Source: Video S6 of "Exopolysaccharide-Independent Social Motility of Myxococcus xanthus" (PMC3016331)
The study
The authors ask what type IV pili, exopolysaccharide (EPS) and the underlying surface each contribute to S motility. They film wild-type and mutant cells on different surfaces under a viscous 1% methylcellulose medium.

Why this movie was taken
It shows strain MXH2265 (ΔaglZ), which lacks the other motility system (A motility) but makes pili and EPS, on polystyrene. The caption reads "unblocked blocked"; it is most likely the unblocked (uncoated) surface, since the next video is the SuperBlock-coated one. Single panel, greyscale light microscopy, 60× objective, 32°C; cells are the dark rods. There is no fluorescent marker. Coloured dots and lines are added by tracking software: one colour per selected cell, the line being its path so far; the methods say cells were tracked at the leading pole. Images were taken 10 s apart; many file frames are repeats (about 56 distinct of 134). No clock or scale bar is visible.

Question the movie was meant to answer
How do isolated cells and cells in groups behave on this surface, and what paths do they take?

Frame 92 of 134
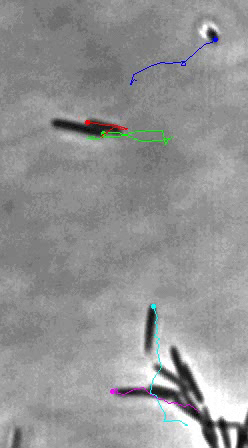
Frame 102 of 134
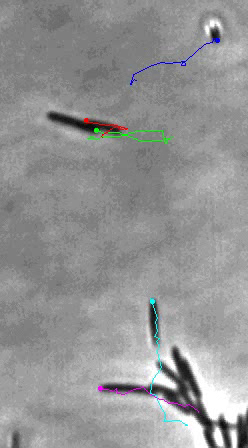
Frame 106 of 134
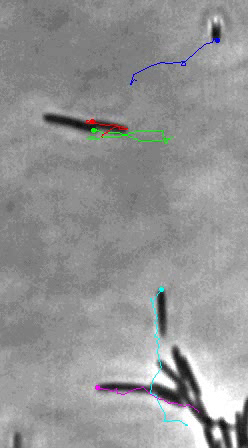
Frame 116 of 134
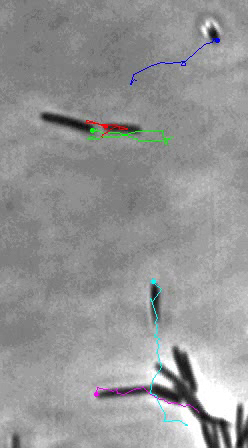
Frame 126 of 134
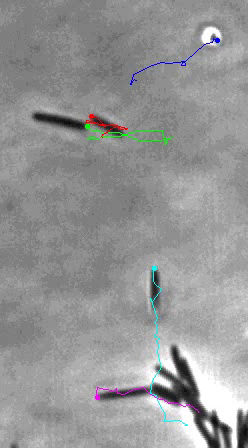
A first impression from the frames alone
A free cell jumps sideways about one body width, then comes back to its original line. Seen: between frames 102 and 106 the whole body shifts obliquely with little rotation. By frames 114-116 it has shifted back toward its earlier line while still gaining ground outward, and it then continues nearly straight. The notes record both sideways moves but not that the second largely undoes the first. Known: in other pilus-driven bacteria, release of one pilus under tension can snap the body sideways. Inference: pili on either side of the leading pole may alternately dominate, giving a lateral tug-of-war whose average is a straight path. This could be a signature of load-sharing among several pili. Rivals are a brief loss of rear contact with drag, or a local stage or flow disturbance, although the bundle nearby does not share the shift.

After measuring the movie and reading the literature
One free cell steps sideways and returns
A bacterium that had just left its group was about one micrometre off its line in a single ten-second picture and nearly back in the next; this was seen once in one cell, did not turn up in four other movies filmed under different conditions, and is timed too coarsely to show a tug-of-war between pili.

One cell that has pulled out of a Myxococcus group and is crossing bare plastic is found about its own width to the side of its line in a single image, and nearly back in the next, while still advancing. That part of the first reading is right, for 1 cell and 1 event. Between frames 102 and 106 the body centre shifts 8.1 px right and 9.7 px outward; by frame 111 it has gone 7.1 px left and another 8.6 px outward. From the bar in Fig 4A the sideways step is about 1 um, and it stands 4.6 SD from the cell's other eight post-exit positions. Stationary neighbours move at most 1.5 px, so neither stage movement nor field-wide flow explains it.

What cannot be tested should be said first. The movie has 29 distinct images at 10 s, so nothing shows whether the cell snapped, crept or swung; "jump" is not earned. No pili are visible and no movie repeats this condition, so the cause is untested.

The one test of the interpretation that could be run did not support it. If sideways pulls are habitually balanced, sideways steps should be followed by opposite ones unusually often. A detector that finds this event found 28 large low-rotation sideways steps in the other movies: 7 were followed by an opposite step (2 of 10 in s001, 5 of 18 in s005) and 0 were undone by half. Strain or surface differs there, so this weakens a general rule without excluding it here. Within this cell, 5 of 7 successive lateral steps change sign, but random wobble about a line would give about two thirds.

My preferred account, at even odds, is that the front was pulled first to one side and then the other by successive pilus attachments, with a loosely held rear following. Against it, such steps were uncommon elsewhere, and EPS-bearing cells mostly move lengthwise. Passive swinging of a partly lifted cell is the main rival: the rear is fainter than the front in 9 of 9 images, although the cell looks longest, hence flattest, in the displaced one. A slingshot in the Pseudomonas sense is linked to rotation, which the first move lacks.

The source paper plots this track, kink included, in Fig 4A at 300 s, and in the passages I read uses it only to show a cell leaving a group. Sideways motion of single cells in this medium was later measured in thousands of cells (PMC4731782). What is left as new is one reversal in one cell. Filming at 10 frames per second or faster with labelled pili would be needed before claiming more.

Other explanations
1) Lateral tug-of-war with opposite correction (first reader), about 0.15. The needed test is whether opposite corrections exceed chance. In this cell 5 of 7 successive lateral centre-step pairs change sign (worked), but independent wobble about a line gives about two thirds, so this does not distinguish. In other movies 2 of 10 (s001) and 5 of 18 (s005) large low-rotation steps were followed by an opposite step, below half, and 0 of 28 were undone by half. That came out against a general rule, though strain or surface differs.
2) Passive swing of a partly detached cell in the viscous medium, returned by its anchor, about 0.25. For: rear faint; projected length 41 -> 36 -> 34 -> 31 px after the event. Against: the cell is at its longest in the displaced image, and the leading pole moves as much as the rear.
3) Stage, flow or focus disturbance, about 0.05: neighbours do not share the shift, but very local flow has no tracer.
4) Tracking or compression artefact, <0.02: segmentation and dot agree, and repeats show the same position.
5) Pilus-release slingshot, about 0.03, untestable at 10 s: P. aeruginosa slingshots are brief and associated with rotation; the first move barely rotated.

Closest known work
Nearest: PMC4731782 (Hu 2016), opened in part: same medium and surface type, single pilus-driven M. xanthus cells; measures sideways motion as the angle between long axis and movement (N = 4395 WT, 730 DK3088, 829 SW504); EPS+ cells mostly move lengthwise. Left as new: only that one sideways step was almost fully reversed in the next image, n = 1.
PMC5385500, opened in part: P. aeruginosa model in which release of one of two tensed pili gives jumps; cites Neisseria tug-of-war. Differs in species, speed and rotation.
PMC4263163, opened in part: P. aeruginosa slow pulls and slingshots; different species, no reversal in passages read.
PMC7519303, not opened (abstract only): M. xanthus pili at the leading pole.

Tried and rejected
First tracker version used the wrong column for cell length; its statistics are discarded and only its width profile is used. Segmentation of the cyan cell is invalid before frame 92, where it merges with the bundle, so only post-exit values are used. A rear-lift-only explanation was tested by darkness profile: no change unique to frame 106. Background registration may reflect optics-fixed mottling, so stationary cells were the drift test; the two-cell and tilted-cell regions (pairUL, LLcell) move on their own and are weak controls. Pooled lateral step correlation is not evidence either way: main -0.19 (moving -0.28), s007 -0.01, s001 +0.15 (moving +0.05), s002 -0.28 (moving -0.47), s005 +0.35 (moving +0.38); negative values are expected from bounded wobble and s002 is mostly immobile cells. The detector was positive-controlled on 1 event only and skips tilted and touching cells.

